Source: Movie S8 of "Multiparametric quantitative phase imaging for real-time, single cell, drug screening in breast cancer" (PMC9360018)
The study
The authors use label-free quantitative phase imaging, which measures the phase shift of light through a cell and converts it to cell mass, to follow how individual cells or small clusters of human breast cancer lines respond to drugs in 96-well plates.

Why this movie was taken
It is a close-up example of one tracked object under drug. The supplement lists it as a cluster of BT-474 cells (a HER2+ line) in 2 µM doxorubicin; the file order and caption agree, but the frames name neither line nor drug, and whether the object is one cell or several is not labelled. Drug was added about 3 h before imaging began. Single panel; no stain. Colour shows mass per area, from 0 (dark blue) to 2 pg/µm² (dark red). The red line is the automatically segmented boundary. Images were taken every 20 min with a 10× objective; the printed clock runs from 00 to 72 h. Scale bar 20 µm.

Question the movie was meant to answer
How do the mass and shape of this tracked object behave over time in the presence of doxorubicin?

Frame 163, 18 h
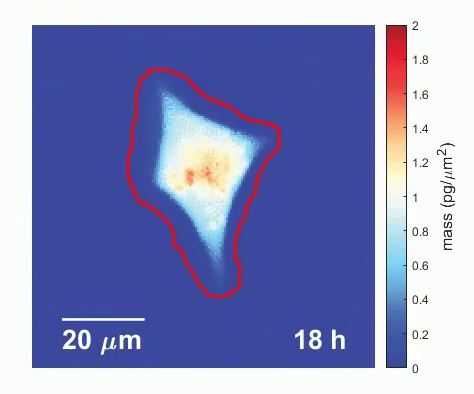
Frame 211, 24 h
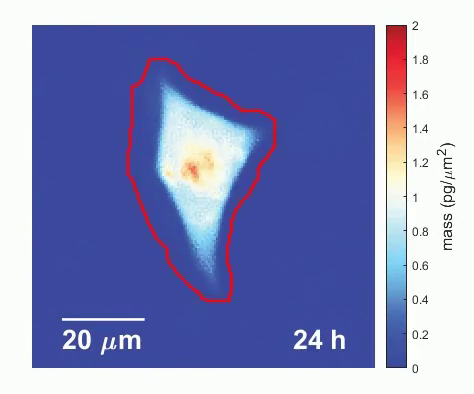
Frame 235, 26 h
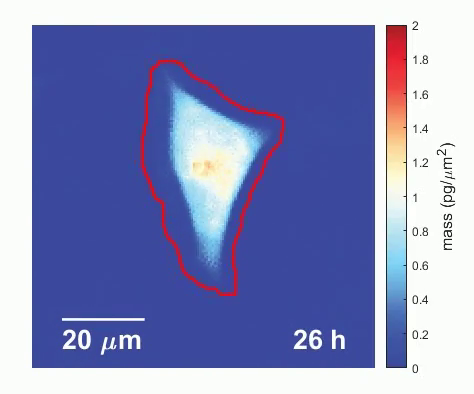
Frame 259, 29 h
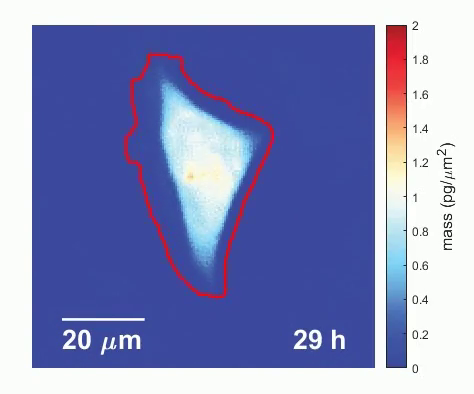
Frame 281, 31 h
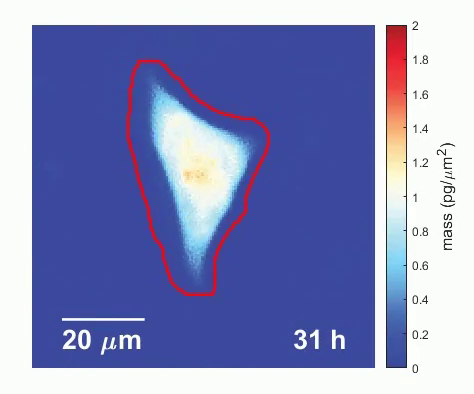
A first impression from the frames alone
The treated cell survives by shrinking and never enlarges as a typical damage-arrested cell would. Summed dry mass reaches about 460 pg by 18-24 h, holds near 450 pg to 31 h, then falls to about 310 pg by 66-72 h. The footprint falls from about 530 to 360 µm². The object stays attached and drawn into tips, with no rounding, blebbing or division. Doxorubicin-treated cancer cells that survive are often described as arrested, enlarged and flattened. This one ends smaller and narrower than it began, which fits neither classic senescent enlargement nor death within the movie. A slow failure to replace protein and RNA is possible, as is autophagy-driven thinning. One object cannot show how common this is.

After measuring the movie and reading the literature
Drug-treated cancer cell grows, then slowly shrinks
One breast cancer cell or tiny cluster in doxorubicin first gains about a quarter in mass, then from about 31 hours slowly loses about a third of it while staying attached; the authors' supplement already plots this curve, and shows that cells of this line lose mass on average at this dose.

The boldest claim that can be kept covers one object: 1 of 1 doxorubicin-treated BT-474 object shows a rise, a plateau and a slow loss of mass. The tests that would say more (raw phase, markers of senescence, death or autophagy, and washout) cannot be run on this material.

The object, a cell or small cluster, goes from 378 pg to a 474 pg plateau and then falls from about 31 h to 323 pg. Its footprint goes from 449 to 563 to 399 µm². Three masks agree and the background is flat. The reader's wording needs correcting, because the object does enlarge, by about a quarter, on the first day; only its end state is small. 'Survives' is not shown either. It does not collapse like the treated cell in S7, but my shape-change test could not tell it from the dead S7 remnant, and its mass is still falling when the movie ends.

Control objects mostly do the reverse. The S5 object nearly doubles. In the S2 field, 18 of 20 long tracks ended heavier, including all 18 that started above 150 pg. Three of the 20 ended over 20% below their peak: one becomes two cells, and two are small compact round bodies. Division was not scored across the field, so the match with non-dividing controls is incomplete.

The paper already contains the result. Fig S3k-m shows this object and its whole mass curve, and the caption says it 'is losing mass'. Fig S6 shows that mean BT-474 growth at 2 µM doxorubicin is below zero in all three plots, and Fig S11d gives a median of -0.0027 per hour at 20 µM. Net mass loss is therefore the average response reported at these doses. One thing sits awkwardly with that: most grey tracks in this object's own well look flat or rising.

The contrast with senescent enlargement is weak. In two other breast lines, flattened senescence was induced at 0.1 µM, and higher doses gave evident apoptosis (PMC6429443). The nearest same-line report outside the source describes BT-474 changing in doxorubicin much as with cardanol, which shrinks attached cells (PMC4687141).

The cause is untested. Failing replacement of protein and RNA is plausible, since doxorubicin halves protein synthesis in endothelial cells (PMC8773916), but slow death fits nearly as well and autophagy was not tested. What is left beyond the paper is a footprint curve for one object, which is ordinary.

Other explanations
1) Slow death not finished by 72 h (about 30%): for, the authors group S3k-p as 'arrested or dying', mass is still falling, and the paper attributes the MCF-7 mean mass loss in doxorubicin to cell death (Fig 2c); against, no S7-like collapse (about 430 to 130 pg). My viability test cannot decide: late S8 frame-to-frame change was 0.06-0.07 and the dead S7 remnant 0.09-0.10, so the test failed its positive control. 2) Autophagy or active breakdown (about 10%, untested; could act together with run-down). 3) Loss of a fragment or cluster member (about 3%): the decline is smooth and no piece was seen leaving. 4) Segmentation, background or focus (about 2%): three masks agree, ring background flat, authors' raw-data curve has the same shape. 5) Classic senescent enlargement: not seen by 72 h in 1 object; the dose makes this a poor test, since in MDA-MB-231 and MCF-10A senescence was induced at 0.1 µM and higher doses gave evident apoptosis (PMC6429443). Percentages are judgements.

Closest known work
PMC9360018 (opened): the same object and the same curve; only the footprint over time and the senescence contrast are left, and neither is a new finding. PMC4687141 (opened): BT-474 in 0.5 µg/ml doxorubicin for 24-96 h, changes 'broadly similar' to cardanol, in which attached cells shrink; population images with clumping, no mass. PMC8773916 (opened): doxorubicin halves protein synthesis in HUVECs; other cell, lower dose, no mass. PMC6429443 (opened): 0.1 µM doxorubicin gives flattened senescent MDA-MB-231 and MCF-10A, higher doses apoptosis; different lines. PMC3928317 (opened): phase-imaging mass of MCF-7 with estrogen or antagonist; no doxorubicin passage found.

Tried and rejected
Mask dependence: three masks, same curve. Background drift: flat. Periodic fluctuation: none dominant, residual SD 6%. Viability by shape change: failed its positive control. S9 integration: outline broke in many frames, with false values of 0-150 pg; frames that worked gave 486 pg at 0 h, 650-696 at 23-27 h, 526 at about 60 h, so Fig S3p is relied on. S2 control tracks that went against growth: 3 of 20 had a negative fitted slope overall (33, 98, 212; 98 still ended heavier) and 3 of 20 ended more than 20% below peak (19, 33, 212). On inspection, 19 rounds up and becomes two cells; 33 and 212 are small compact round objects, probably debris or dead cells. Tracking was automatic with 370 track pieces, so merges and biased survival of tracks are possible, and division was not scored: the test on matched non-dividing DMSO objects is only partly met. My first draft called mean growth at this dose 'near zero'; Fig S6 shows it is negative.

